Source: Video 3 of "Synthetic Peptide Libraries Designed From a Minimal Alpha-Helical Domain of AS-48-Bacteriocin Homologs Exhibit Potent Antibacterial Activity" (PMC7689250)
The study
The authors take a 25-amino-acid helical region of the bacteriocin enterocin AS-48 and of related sequences from three other bacteria, design synthetic variants with changed charge, tryptophan content and amphipathicity, and test them on bacteria and on mammalian cells.

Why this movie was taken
It belongs to a live-imaging set on how the peptides act on bacteria. E. coli BL21 expressing GFP (green, inside the cells) were diluted, mixed with 16 µM of one peptide in PBS and kept at 37°C on an inverted fluorescence microscope. The set covers four candidate peptides and one control peptide. The file does not name its peptide; from file order it is probably syn-larvacin-27, but this is unsure. Single panel, GFP channel on black. One image every 10 min for 8 h (49 frames; clock printed from 0 to 480 mins). Scale bar 10 µm.

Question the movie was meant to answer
Does the GFP fluorescence of the bacteria change during incubation with the peptide, and if so when and how?

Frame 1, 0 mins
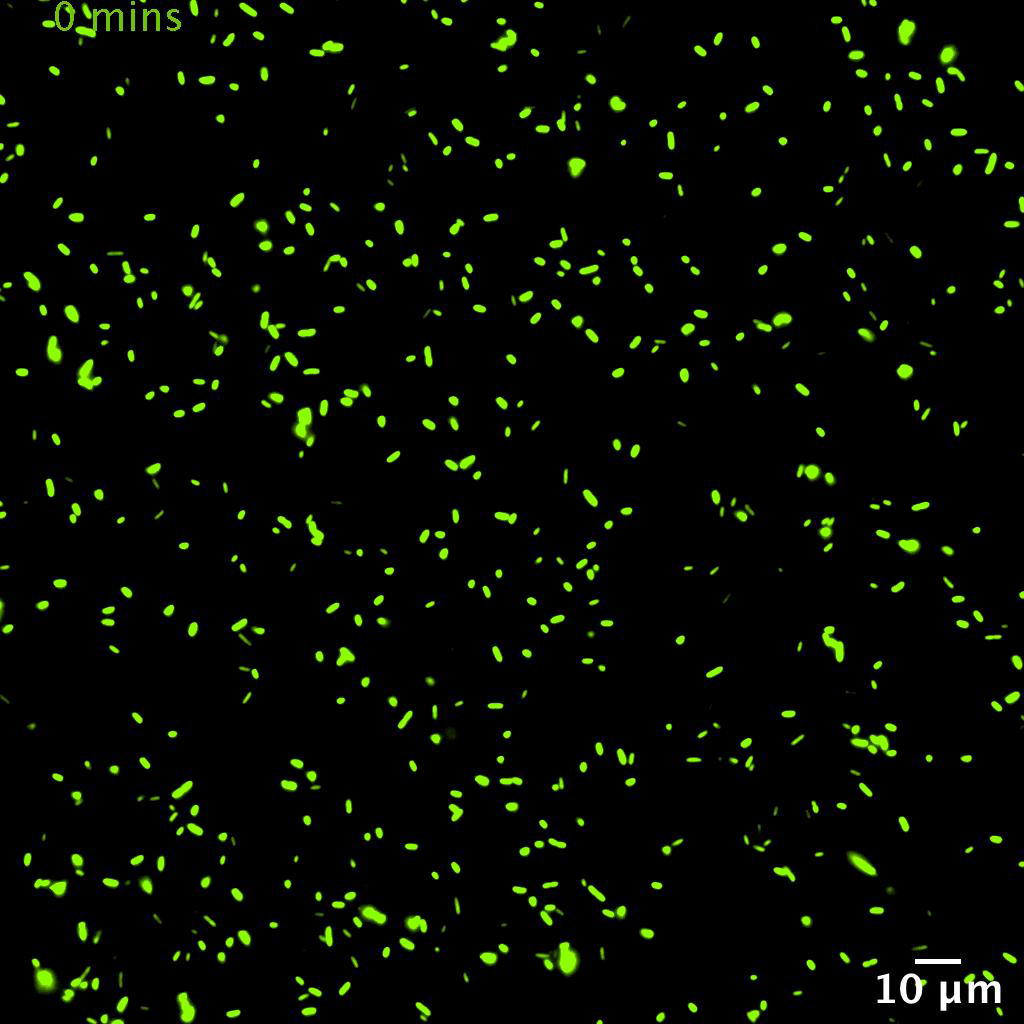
Each *E. coli* BL21 cell here is a short rod packed with soluble GFP, held in by the inner membrane, with the peptidoglycan wall and lipopolysaccharide-rich outer membrane outside it. Cationic, amphipathic helices related to the AS-48 region are generally thought to bind the anionic outer surface, displace the divalent cations that bridge lipopolysaccharide, and then insert into the inner membrane. GFP is a demanding reporter of that damage: at about 27 kDa it should stay inside when ions leak through small defects, and escape only through large breaches or lysis. Fluorescence could also fall through acidification of the cytoplasm, proteolysis or bleaching, so dimming alone will not prove leakage. PBS supplies no carbon source, so little growth or new GFP synthesis is expected to replace what is lost.

At the first time point most cells still hold their GFP: hundreds of compact rods, roughly 2–4 µm long, fluoresce strongly against dark medium. Many look saturated, which could hide early partial losses. A minority are thin and dim, probably from uneven expression, focus or prior damage. A few cells sit in bright clumps, but without an earlier frame I cannot say whether the peptide caused them. The population therefore starts largely intact by this measure, though viability is not shown.

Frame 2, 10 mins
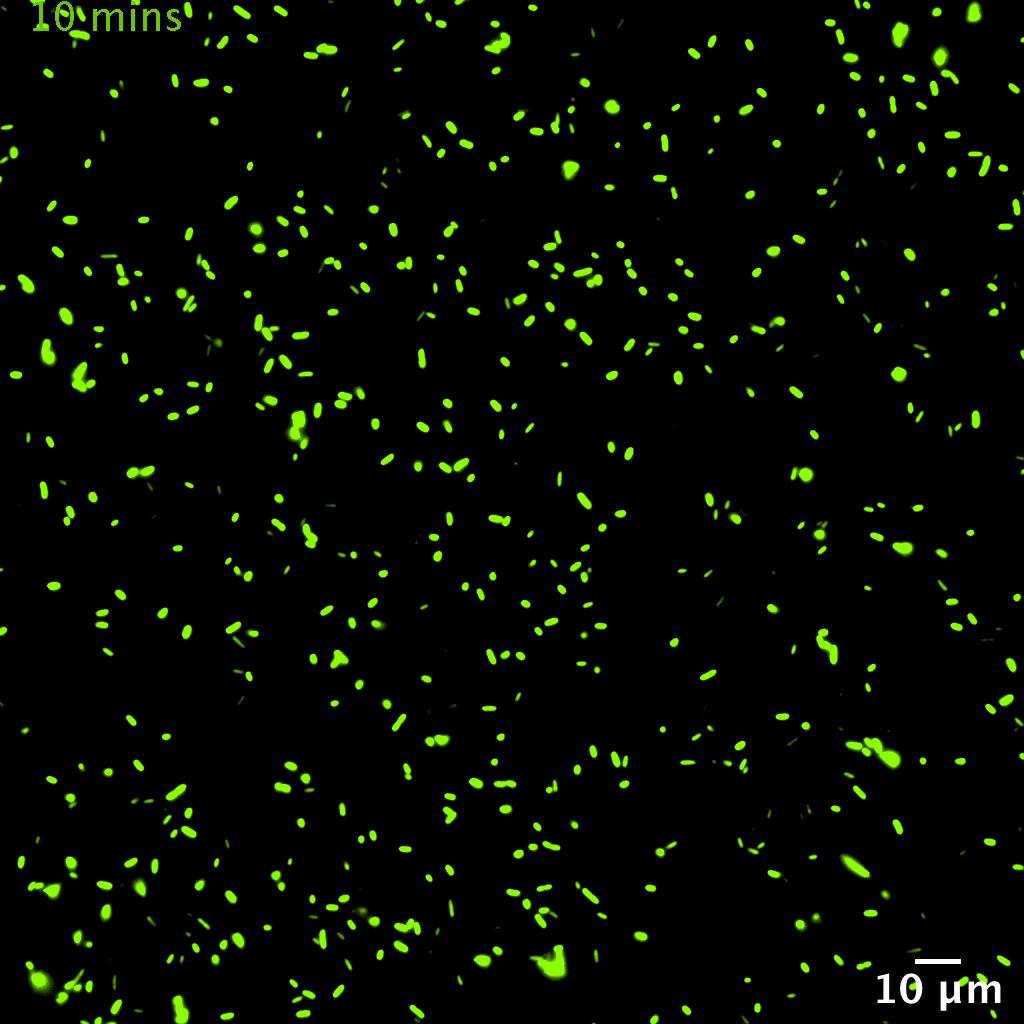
The peptide has not caused wholesale GFP loss in the first 10 minutes: more than nine in ten bright rods keep their outline and signal, so their inner membranes probably have no breach large enough to release the protein. Smaller leaks, such as loss of ions or membrane potential, would go unseen.

A few cells already fail, however. At least half a dozen bright rods become thin, dim rods in the same place and at the same tilt, with no more than about a third of their former signal, while their neighbours stay bright. An inner-membrane breach that drains most GFP and leaves the wall standing is the likeliest cause, although sudden acidification of the cytoplasm would look similar. No halo of released GFP is seen, but free protein would disperse well within 10 minutes. Several rods that were already dim also fade, so some of that minority may be cells emptied before imaging began.

The cells are also still settling. A few newly appear beside attached neighbours, one blurred cell sharpens, and a large bright body joins an existing clump, while some other cells leave. Peptide neutralising surface charge could promote such sticking, but sedimentation alone explains it.

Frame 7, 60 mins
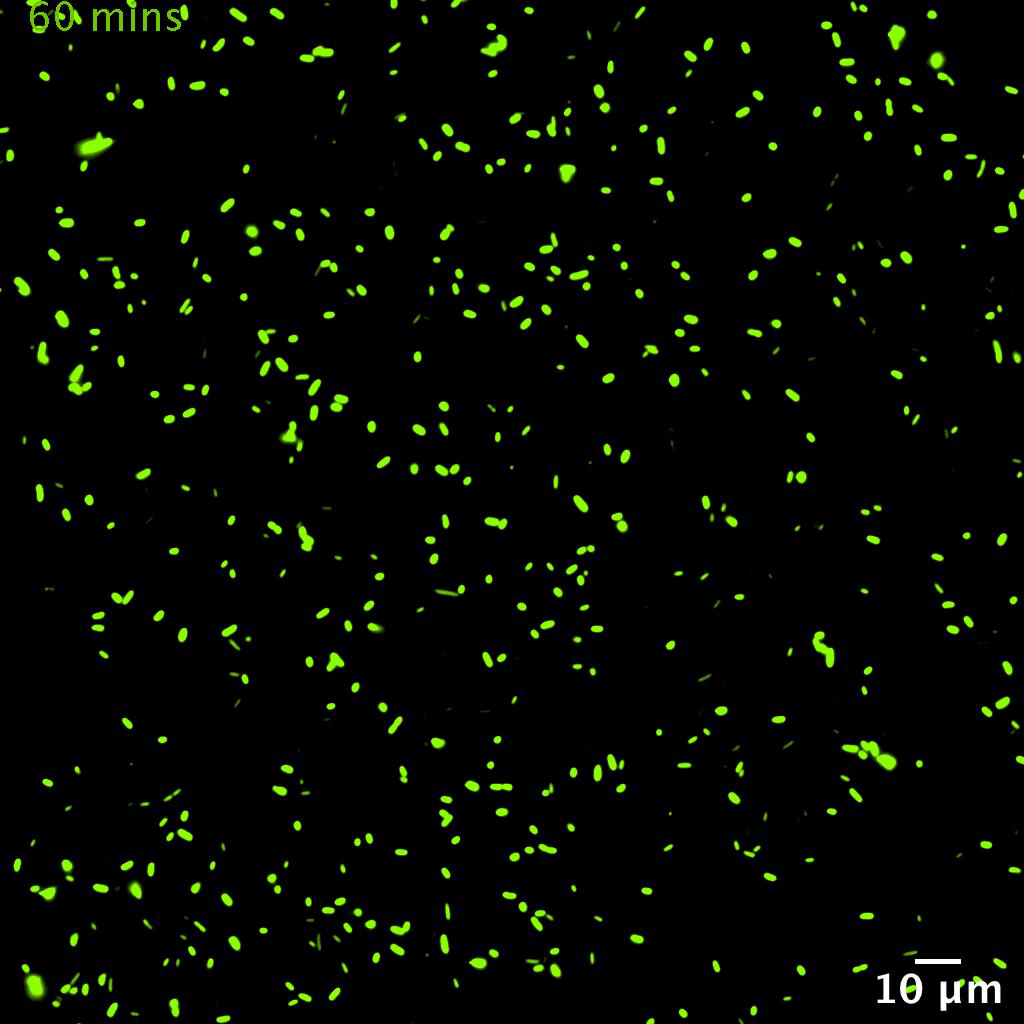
The *E. coli* population still holds most of its GFP after an hour with the peptide, but failures are most frequent at the start. About 9% of bright cells are lost or sharply dimmed between 10 and 20 mins, and about 3% between 50 and 60 mins. The most fragile or most exposed cells may go first. Saturation could hide partial losses in the rest, and the frames cannot show ion leakage or viability.

Two kinds of loss are visible. Some bright rods collapse within one 10-minute gap to a thin, dim rod with the same position and tilt: one between 10 and 20 mins, one between 20 and 30, another between 30 and 40 and another between 50 and 60. They keep roughly 10–20% of the recorded signal, which suggests a sudden breach that drains most GFP from an intact wall, though acidification could mimic it. Most losses leave no trace, as when one of a touching pair vanishes beside its bright partner. A large cluster also disappears whole between 20 and 30 mins, which looks like detachment; complete lysis could account for some single cells. Other cells and a new clump arrive, but existing clumps do not generally grow, so the peptide-driven sticking I suggested earlier has little support.

Attached rods show no clear elongation or division, as expected in carbon-free PBS, so growth arrest cannot be credited to the peptide.

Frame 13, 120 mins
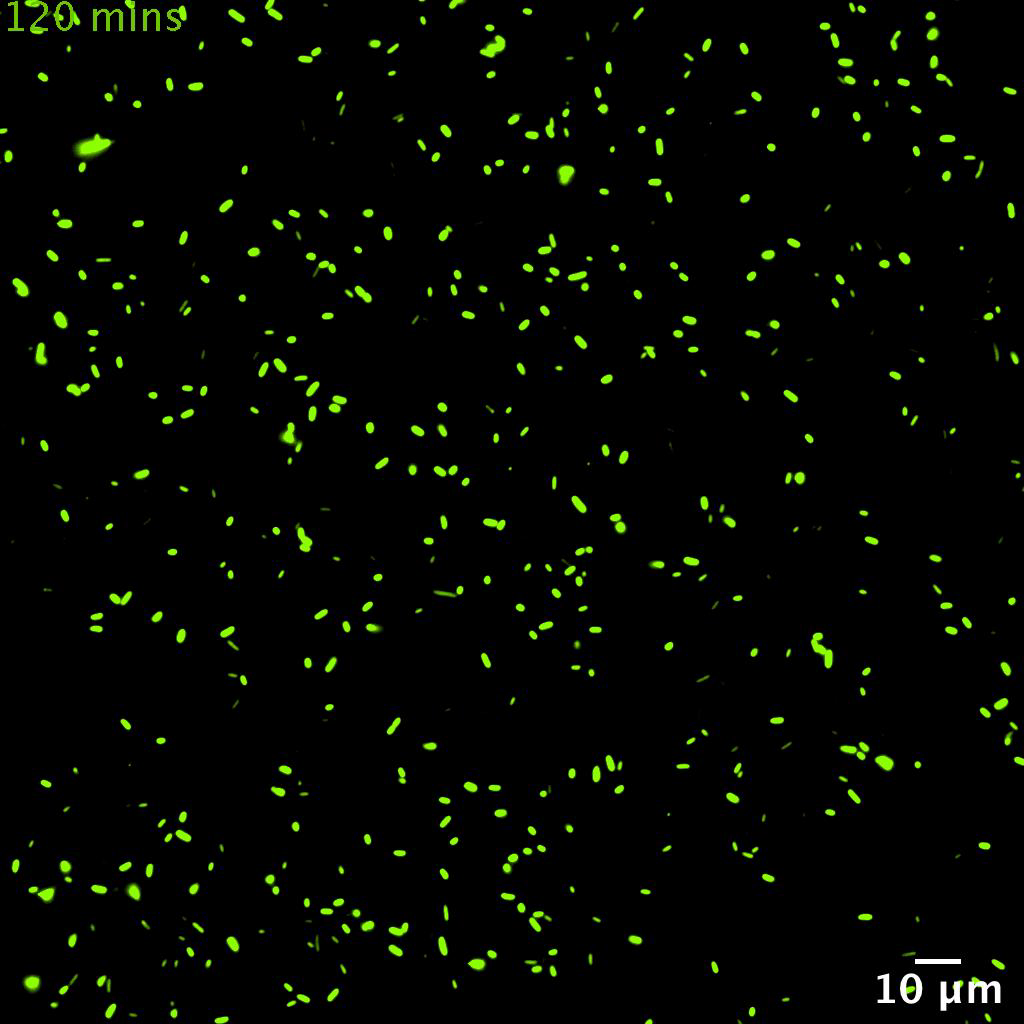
The *E. coli* population passes through a quieter hour: only about 1–2% of bright cells are lost or sharply dimmed in each 10-minute gap, and most attached rods remain bright and compact. The peptide has still not caused widespread breaches large enough to empty them.

Many losses are abrupt and traceless. A round body disappears between 110 and 120 mins while the cell beside it stays bright, and one clump loses its largest part between 70 and 80 mins, leaving the smaller cells attached. Detachment is the simpler explanation for these, although rapid lysis within a 10-minute gap could look the same. Others leave a remnant. One bright rod between 90 and 100 mins and two between 110 and 120 mins shrink to dim rods with about a fifth of the signal, in place and beside unchanged neighbours. A breached inner membrane inside a standing wall fits these best, with acidification as the alternative.

New rods also settle, and clumps shrink or break up, which further weakens the idea of peptide-driven aggregation. Some thin rods fade slowly, including a close pair that dims in place. Gradual GFP loss, bleaching or acidification would fit equally well.

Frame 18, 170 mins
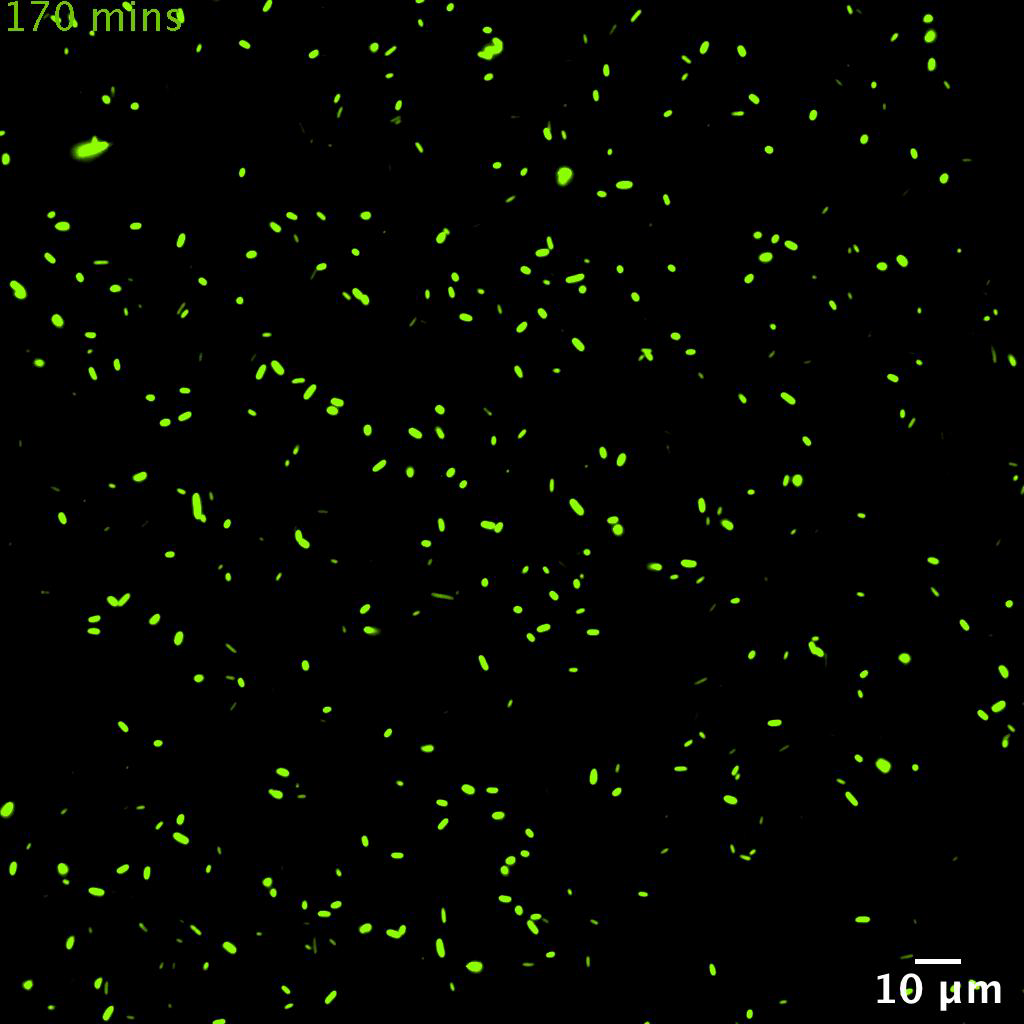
The *E. coli* cells enter a sustained wave of failure. From 120 mins onward about 5–8% of the bright cells are lost or sharply dimmed in every 10-minute gap, several times the rate of the previous hour, and the count of bright objects falls by nearly a quarter by 170 mins. The gap from 160 to 170 mins is the heaviest so far, but only slightly, so no single step dominates. The lost cells are scattered over the whole field, often with untouched neighbours, and the stationary cells hold their places. One shared jolt or flow therefore explains little of it.

Most of these cells go without a halo or remnant, so complete lysis and release from the glass cannot be told apart. One clump is gone by 170 mins after shrinking at 160 mins, which looks like detachment. A few rods do leave evidence: one between 140 and 150 mins and another between 160 and 170 mins drop to about a fifth of their signal yet keep their place and tilt, as expected if the inner membrane is breached and the wall holds.

Why failure quickens after two hours is not shown. Slow build-up of peptide damage, fading energy reserves and weakening adhesion are all possible. New bright cells also settle, including a large elongated body at 130 mins and several rods by 170 mins, so cell count alone is a poor measure of killing.

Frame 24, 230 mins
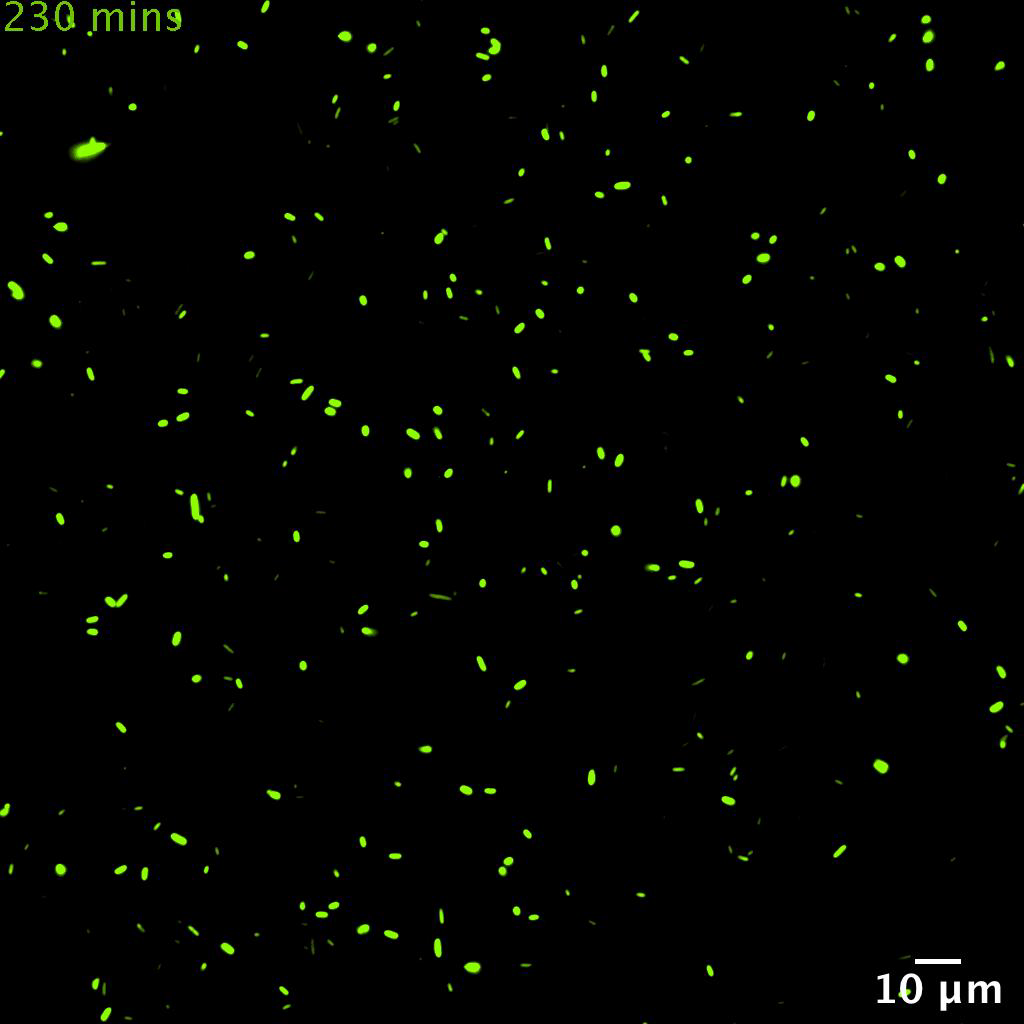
The wave of *E. coli* failure peaks and then eases. About 11% of bright cells are lost or sharply dimmed between 180 and 190 mins, the highest rate so far, but only about 4% per gap after 200 mins. By 230 mins there are roughly a third fewer bright objects than at 170 mins. Losses fall in every 10-minute gap and scatter among unaffected neighbours, so a single shared disturbance cannot explain them. Touching cells go one at a time: two doublets lose one member by 210 and 220 mins while the other stays bright, and another goes in two steps by 200 mins. Each cell therefore seems to reach its own failure point, either lysis or release from the glass.

Most of these cells leave no trace, but two rods, bright at 180 mins, are thin and dim at 190 mins in the same place and at the same tilt, and then persist. A breach that released most of their GFP while the wall kept its shape fits best; sudden acidification could mimic this. Traceless losses and remnants may be two outcomes of one envelope failure, depending on whether the wall survives, but the frames cannot show that. The remaining bright rods argue against complete killing by rupture.

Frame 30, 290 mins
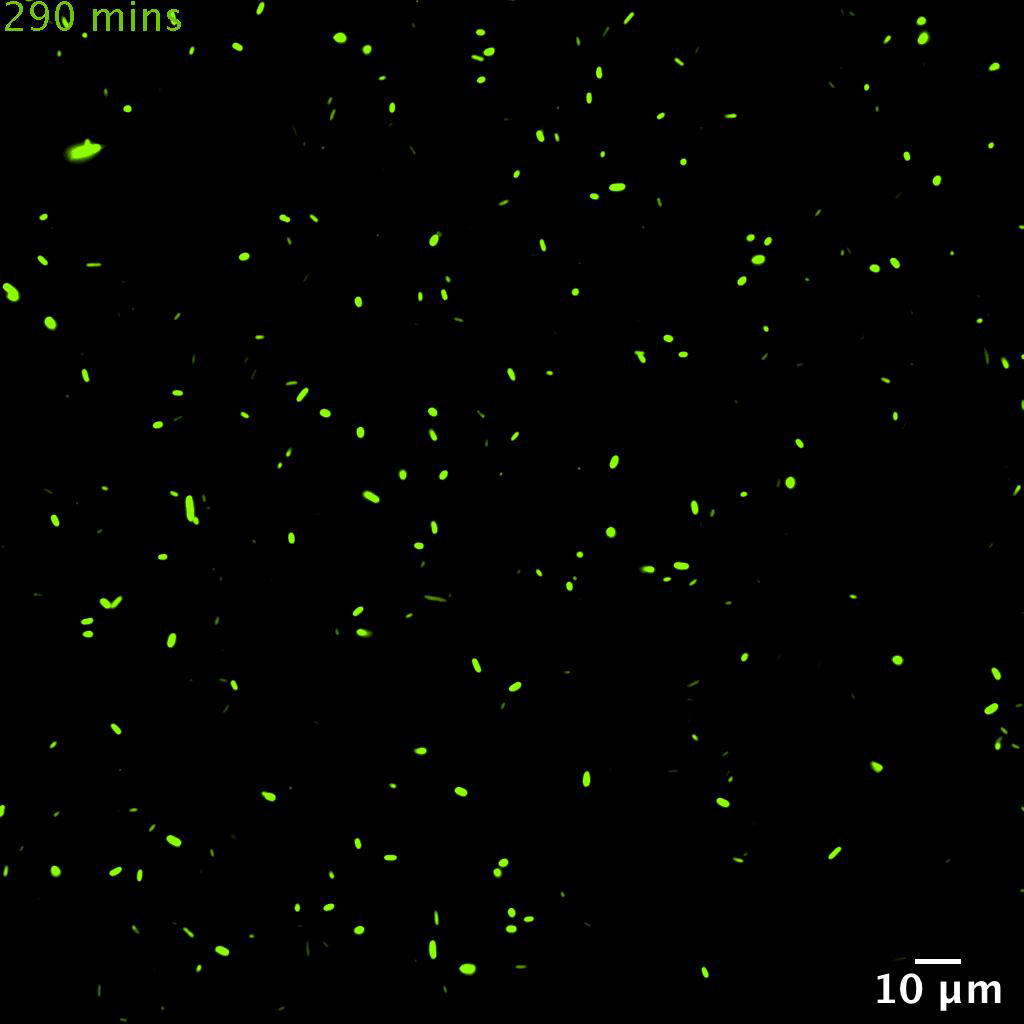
The *E. coli* cells go on failing one at a time, but more slowly, with about 2–3% of bright cells lost or sharply dimmed in most 10-minute gaps after 240 mins. The wave of the previous two hours has passed, perhaps because the fragile or weakly attached cells are gone.

Two kinds of loss continue, and traceless disappearance no longer dominates. Some losses are abrupt: one member of a touching doublet goes between 240 and 250 mins, one of a close pair between 260 and 270 mins, and two other neighbours go in separate steps, with no halo or remnant. Lysis or detachment would fit each. At least as many rods now lose GFP in place. One thin rod, clear at 230 mins, dims over successive frames, another fades to a faint rod, and a bright cell leaves a thin, dim one at its site by 240 mins. A nearby long, dim rod barely changes, so uniform bleaching is unlikely to explain this. Leakage through a damaged inner membrane is probable, though acidification or proteolysis remains possible.

A bright rod that settles by 250 mins shows cells still move, and most survivors keep their GFP, suggesting that susceptibility varies between cells.

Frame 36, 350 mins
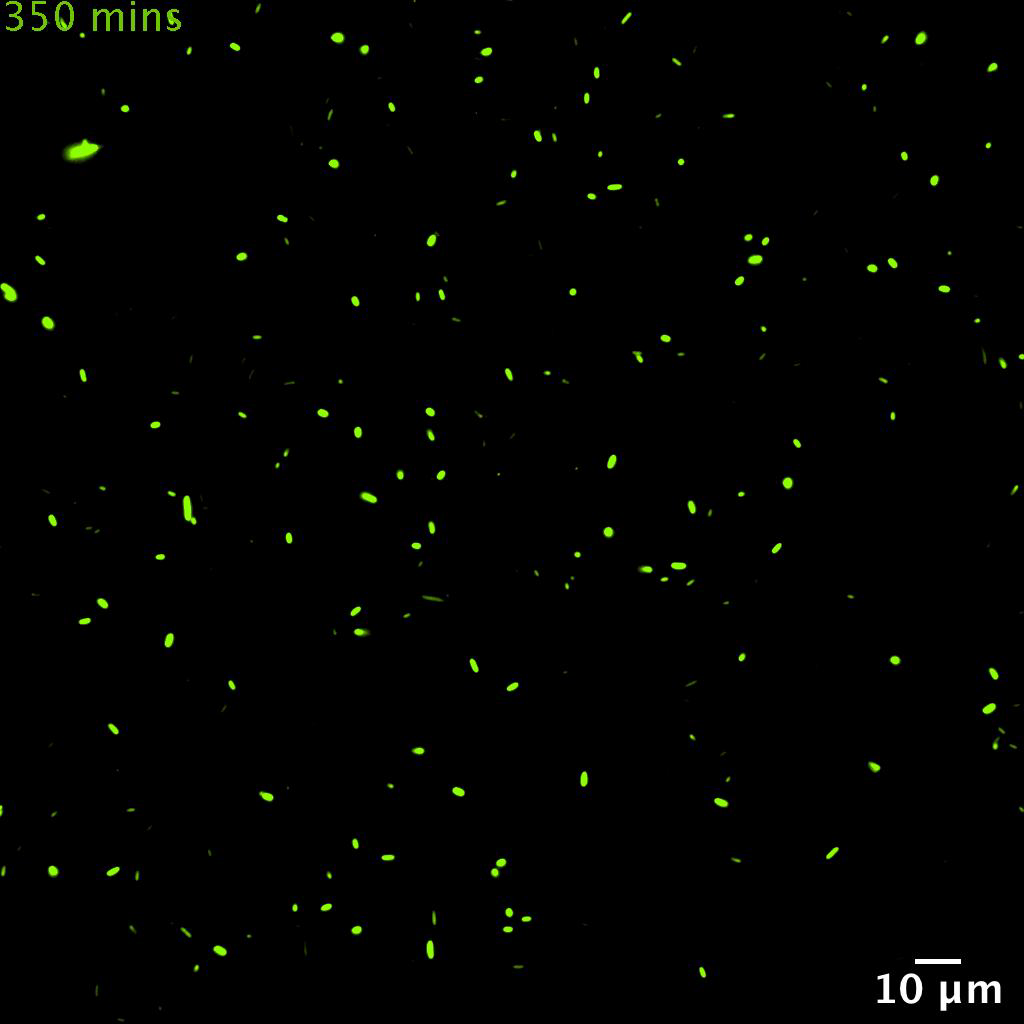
Few *E. coli* cells now fail, about 1–2% of the bright ones in each 10-minute gap, and most of those that do lose GFP in place rather than vanish. One bright rod holds its signal until 310 mins, looks thin at 320, is faint at 330 and is nearly gone by 340. Another drops sharply between 310 and 320 mins, then fades slowly while keeping its position and orientation, and a third goes from clear to faint by 300 mins and is lost by 310. A fast drop with a fainter tail suggests that the inner membrane breaches and releases most GFP while the wall still holds the rod shape. The apparent thinning probably reflects lower signal rather than shrinkage. Neighbours stay bright, so bleaching alone does not fit, although acidification could contribute.

Because cells that stay on the glass can empty this way, loss of fluorescence here owes less to detachment than it did in the first four hours. Abrupt losses still occur, as in one arm of a V-shaped pair by 300 mins, and a few bright cells newly settle. Most attached bright cells still retain GFP.

